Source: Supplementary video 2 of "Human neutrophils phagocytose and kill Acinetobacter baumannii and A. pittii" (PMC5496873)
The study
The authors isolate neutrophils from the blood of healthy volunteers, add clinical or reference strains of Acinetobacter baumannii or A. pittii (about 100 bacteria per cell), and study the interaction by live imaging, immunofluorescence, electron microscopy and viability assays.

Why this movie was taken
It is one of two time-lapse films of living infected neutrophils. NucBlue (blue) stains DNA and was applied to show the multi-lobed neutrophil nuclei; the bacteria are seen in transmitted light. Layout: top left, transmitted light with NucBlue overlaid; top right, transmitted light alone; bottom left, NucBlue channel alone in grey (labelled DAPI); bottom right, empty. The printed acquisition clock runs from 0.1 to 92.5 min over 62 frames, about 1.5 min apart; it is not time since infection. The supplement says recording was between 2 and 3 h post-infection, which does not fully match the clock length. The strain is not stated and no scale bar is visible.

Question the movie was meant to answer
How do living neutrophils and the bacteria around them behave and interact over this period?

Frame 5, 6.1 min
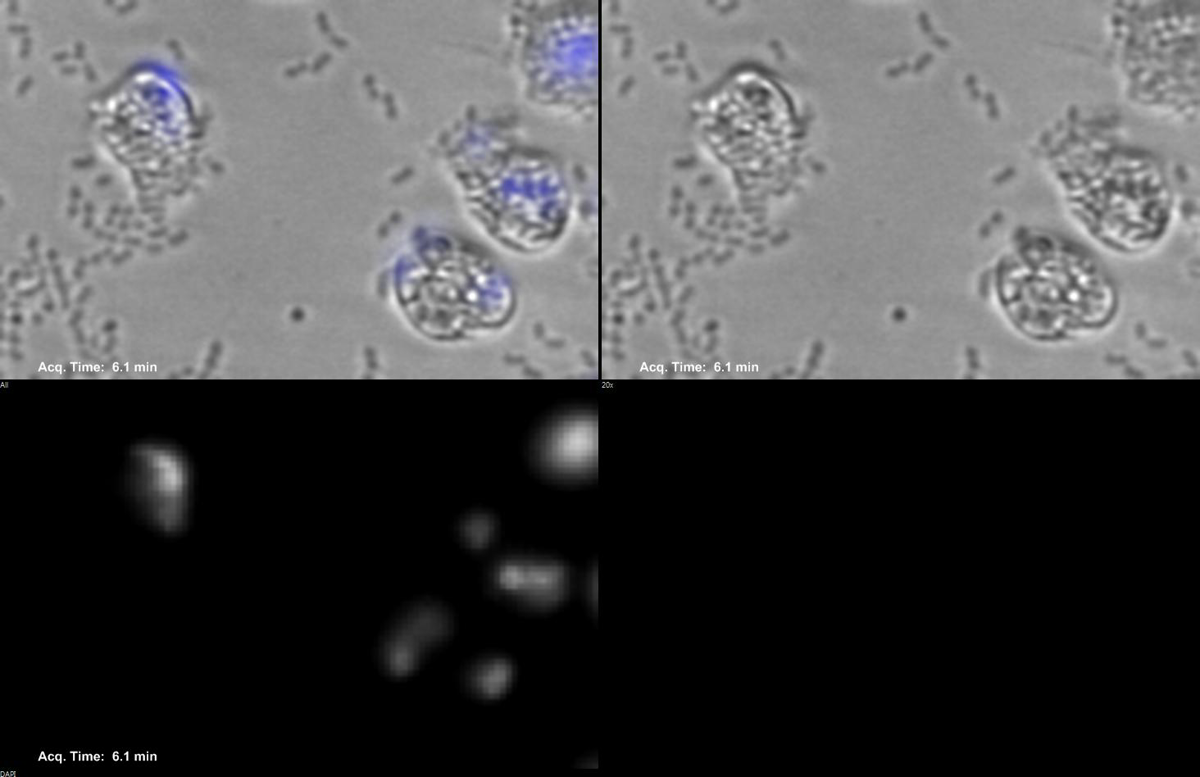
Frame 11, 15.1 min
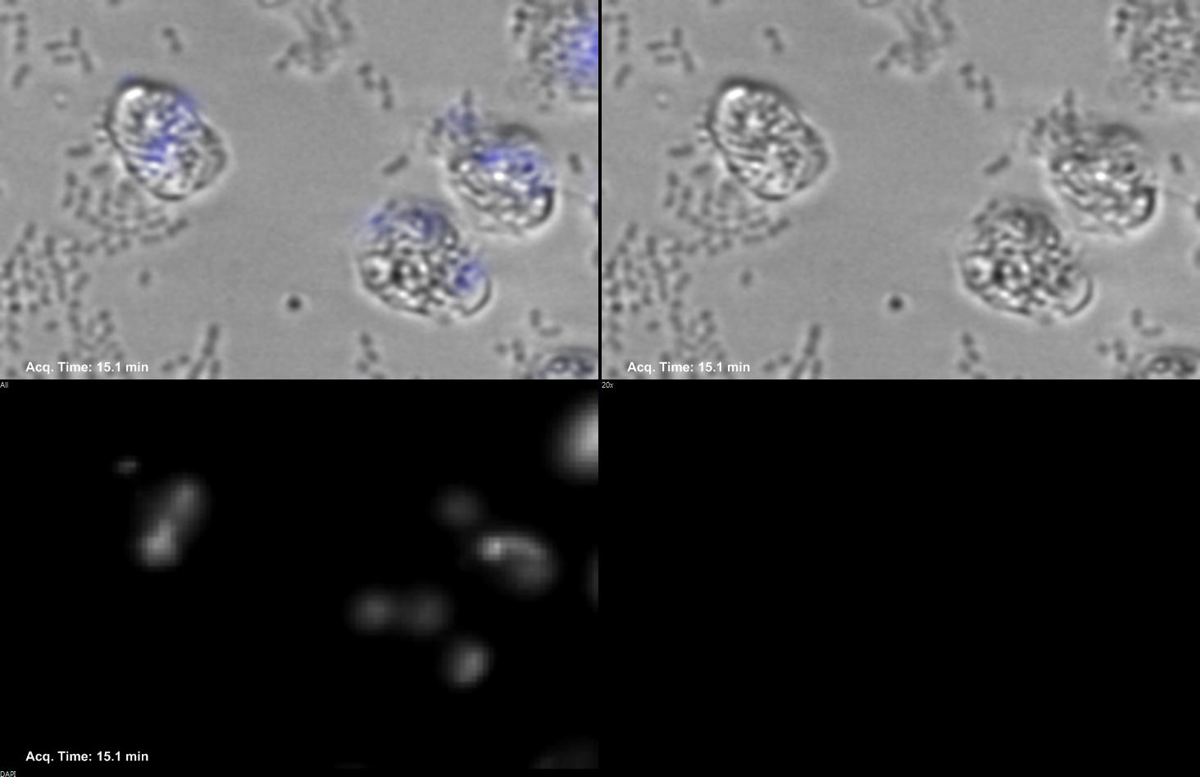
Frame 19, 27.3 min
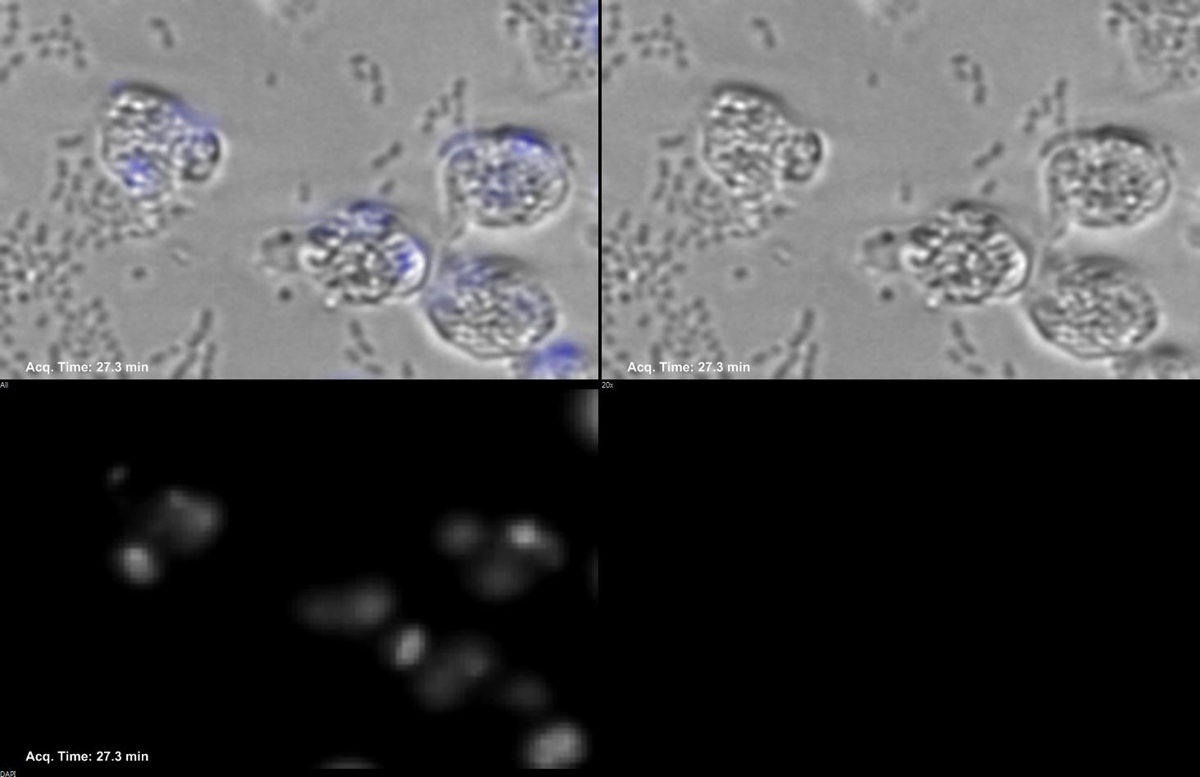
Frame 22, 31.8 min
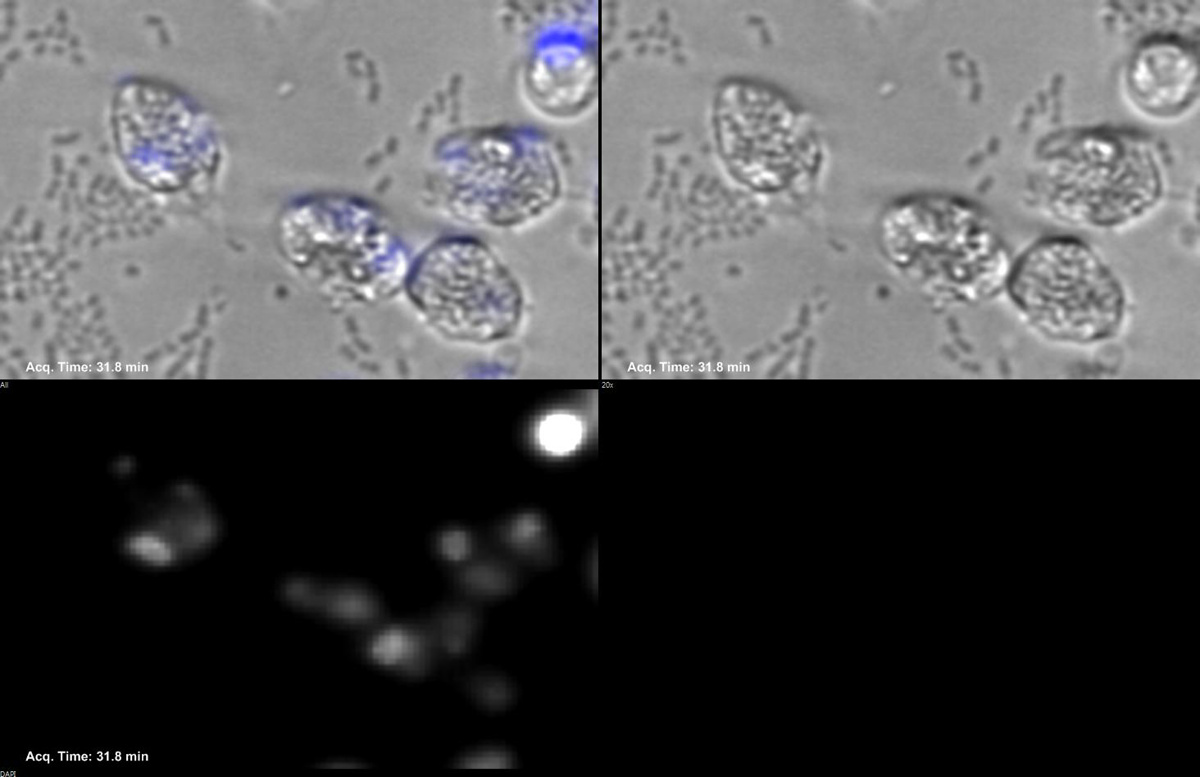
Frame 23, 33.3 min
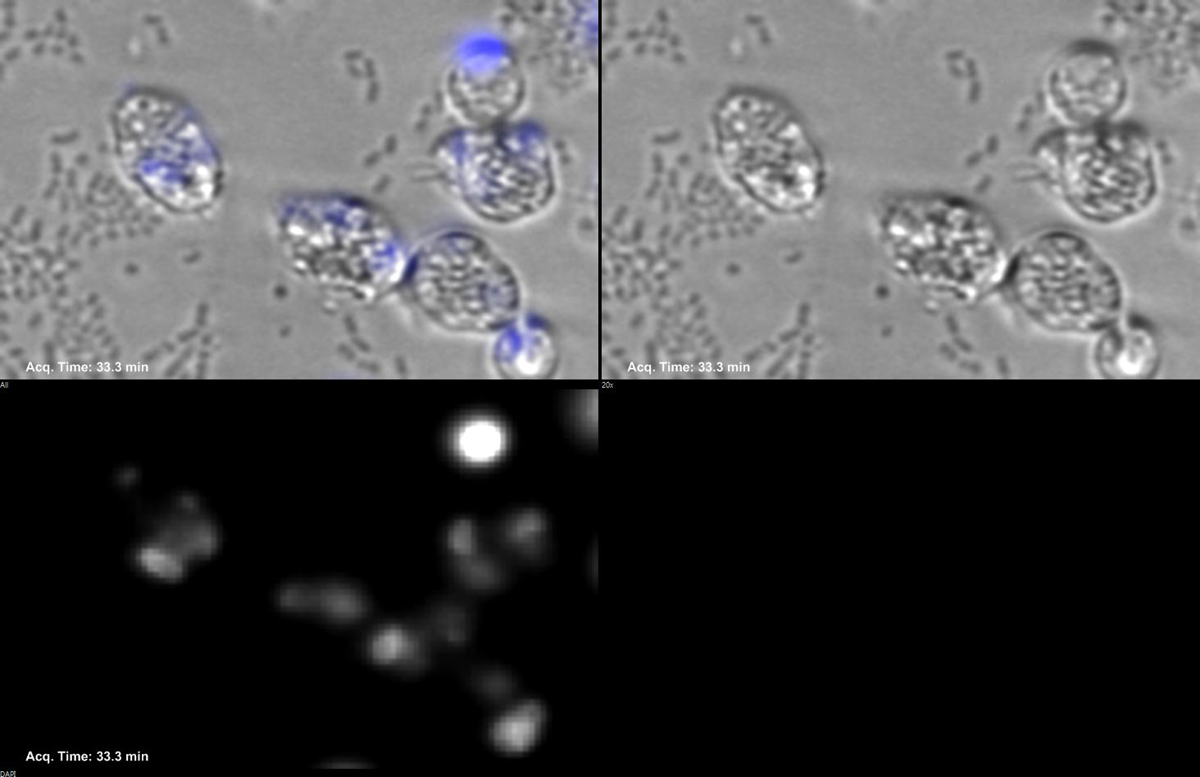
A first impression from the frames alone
Rods appear on glass that looked bare before a neutrophil passed over it: possible carriage and release of bacteria. In the frames, two or three rods come into view at the trailing margin of the lower cell/newcomer pair near 48 min and are clear from frame 34. Using the fixed dark dot and the small colony as landmarks, the same spot looks empty in the first frames, before the lower cell spread and crawled over it. Earlier, rods along that cell's side were lost from view at about 7.6-10.6 min. The notes read the later rods as 'covered but not kept'. If the ground was bare, the inference changes: the neutrophil may have carried rods on its surface or in an open pocket and left them behind, or even expelled them. A neutrophil acting as a short-range carrier of Acinetobacter would matter for spread. Settling from the medium, or growth from one unseen rod beneath the cell, could look the same.

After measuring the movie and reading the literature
Live bacteria left where a neutrophil had passed
At two spots in one movie, glass that looked empty before a neutrophil crawled over it held dividing bacteria afterwards, but crossed ground gained no clear excess over untouched ground, so nudging plus growth, or ordinary settling, explains this at least as well as carriage and release.

First, what failed: no bacterium could be followed through a cell's passage, and ground crossed by neutrophils did not gain clearly more new bacteria than untouched ground. Carriage is therefore not established.

The first reader's observation does hold. After drift correction on the isolated dot, the positions of the later rod and dot are bare in frames 1-5. The lower neutrophil covers them until frame 31; the rod is visible at frame 32 and the dot clear by frame 36. Both stay essentially put and the rod later divides, so it was alive. A second site behaves similarly: bare through frame 15, crossed by the newcomer, with a dark spot fixed to the glass beneath its edge by frames 20-24 that proves to be a rod and divides. That is two sites in one movie. In Supplementary video 1 I found none: rods beside or partly under the cell were uncovered in place and other ground was cleared.

The neighbourhood of site 1 was not empty. One rod touched the cell's edge, was pushed about 13 pixels (roughly a micrometre) and overrun 10-20 pixels from where the pair appears. Growth over 39 minutes could make a rod and a dot from it, as in the adjacent colony. Nearby, a two-cell chain was overrun and one rod re-emerged about 10 pixels away, so not everything covered is kept. I favour this for site 1 (about 0.45), but the hidden rod leaves no signal in frames 7-15 and only a suggestive one later.

Settling is nearly as likely (about 0.33). New objects on swept ground number 1 in 15,755 pixels, against 16 in 53,022 on untouched ground; far from earlier rods the densities match, 1.21 and 1.39 per 10,000 pixels. The mask missed the dot and site 2; adding them by hand leaves three objects, too few to show an excess. Free rods also land close by in frames 33-38. Against settling, both rods appear almost as soon as the cell leaves.

At site 2 the rod was beneath the cell early and was not dropped from the tail; its source is unknown. Release of eaten bacteria has no support. The paper mentions neither overrunning nor carriage, only rapid division with continuous engulfment. Neisseria riding on neutrophils and the cited A. baumannii 'taxi' already cover the idea. Labelled bacteria with an outside-only antibody and z-stacks would decide.

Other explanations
1. Floating rods landed, before coverage or at uncovering (about 0.33). For: new objects on swept ground are no denser than on never-covered ground (0.63 against 3.02 per 10,000 px; 1.21 against 1.39 far from earlier rods); free rods arrive beside the patch in f33-38 at about (108,28), (135,-10), (195,25), (205,63); a rod appears transiently near it in f13. Against: site 1 was covered until f31 and both rods are present within one to a few frames. Automatic arrivals (17 isolated, 0.009-0.037 per 10,000 px per frame) predict 0.01-0.05 on the 6,374 px revealed in two frames; by-eye arrivals predict about 0.3 (inference). The detector missed mobile arrivals, so its rate is a lower bound. Site 2 could be a landing just before coverage.
2. Carriage on the surface or in an open pocket over several um, then deposition (about 0.15). For: site 2 appears after the newcomer swept over four or so rods, the nearest about 40 px away; a dark spot at its front moves (203,22), (213,12), (225,0) in f13-15. Against: the spot is lost in f16-19 and may be cell texture; no excess on swept ground; none in video 1.
3. Expulsion of engulfed rods (about 0.05). Against: no release seen; at site 2 the rod is already fixed to glass beneath the cell; the rods divide, whereas the paper reports intracellular killing.
4. Registration or focus artefact (about 0.02). Dot, colony and bare-control points agree.

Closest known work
Nearest opened: PMC3174955, Neisseria adhere reversibly to the rear of migrating human neutrophils on glass, are carried, can dissociate, and are transported from one site. Same: neutrophils, live imaging, extracellular carriage. Differs: pilus-dependent microcolonies followed directly; here no bacterium is followed through.
PMC5808340 (opened at passages): cites earlier work (Kamoshida 2016, not found in PMC search; not read) that A. baumannii adheres to neutrophils and is transported, the 'bacterial immunity taxi'. It already states the carrier idea for this species.
PMC3716708 (opened at passages): phagocytes on staphylococci adhering to glass, counted by bacteria remaining; no carriage in the passages read.
PMC8376066 (abstract only): A. baumannii leaves macrophages; other cell.
Left as new: at most two occurrences of dividing Acinetobacter on previously bare glass after a neutrophil passed, cause untested.

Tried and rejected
Whole-panel phase correlation failed; dot tracking replaced it. Following the edge rod beneath the cell failed after f6. A temporal-median search beneath the cell was convincing at site 2 only. The swept against never-covered count gave no clear excess; its limits are gaps in the cell mask (dot and site 2 missed), 19,317 of 43,881 swept px without a usable bare view, and colony growth inflating the never-covered count at short distance. A rod at (150,10) behind the lower cell in f11-18 was not used: its ground was covered in f1. Rods at (165,-80) lack an established bare view. A streak at the newcomer's tail in f32-33 may be a retraction fibre. No release event was seen.

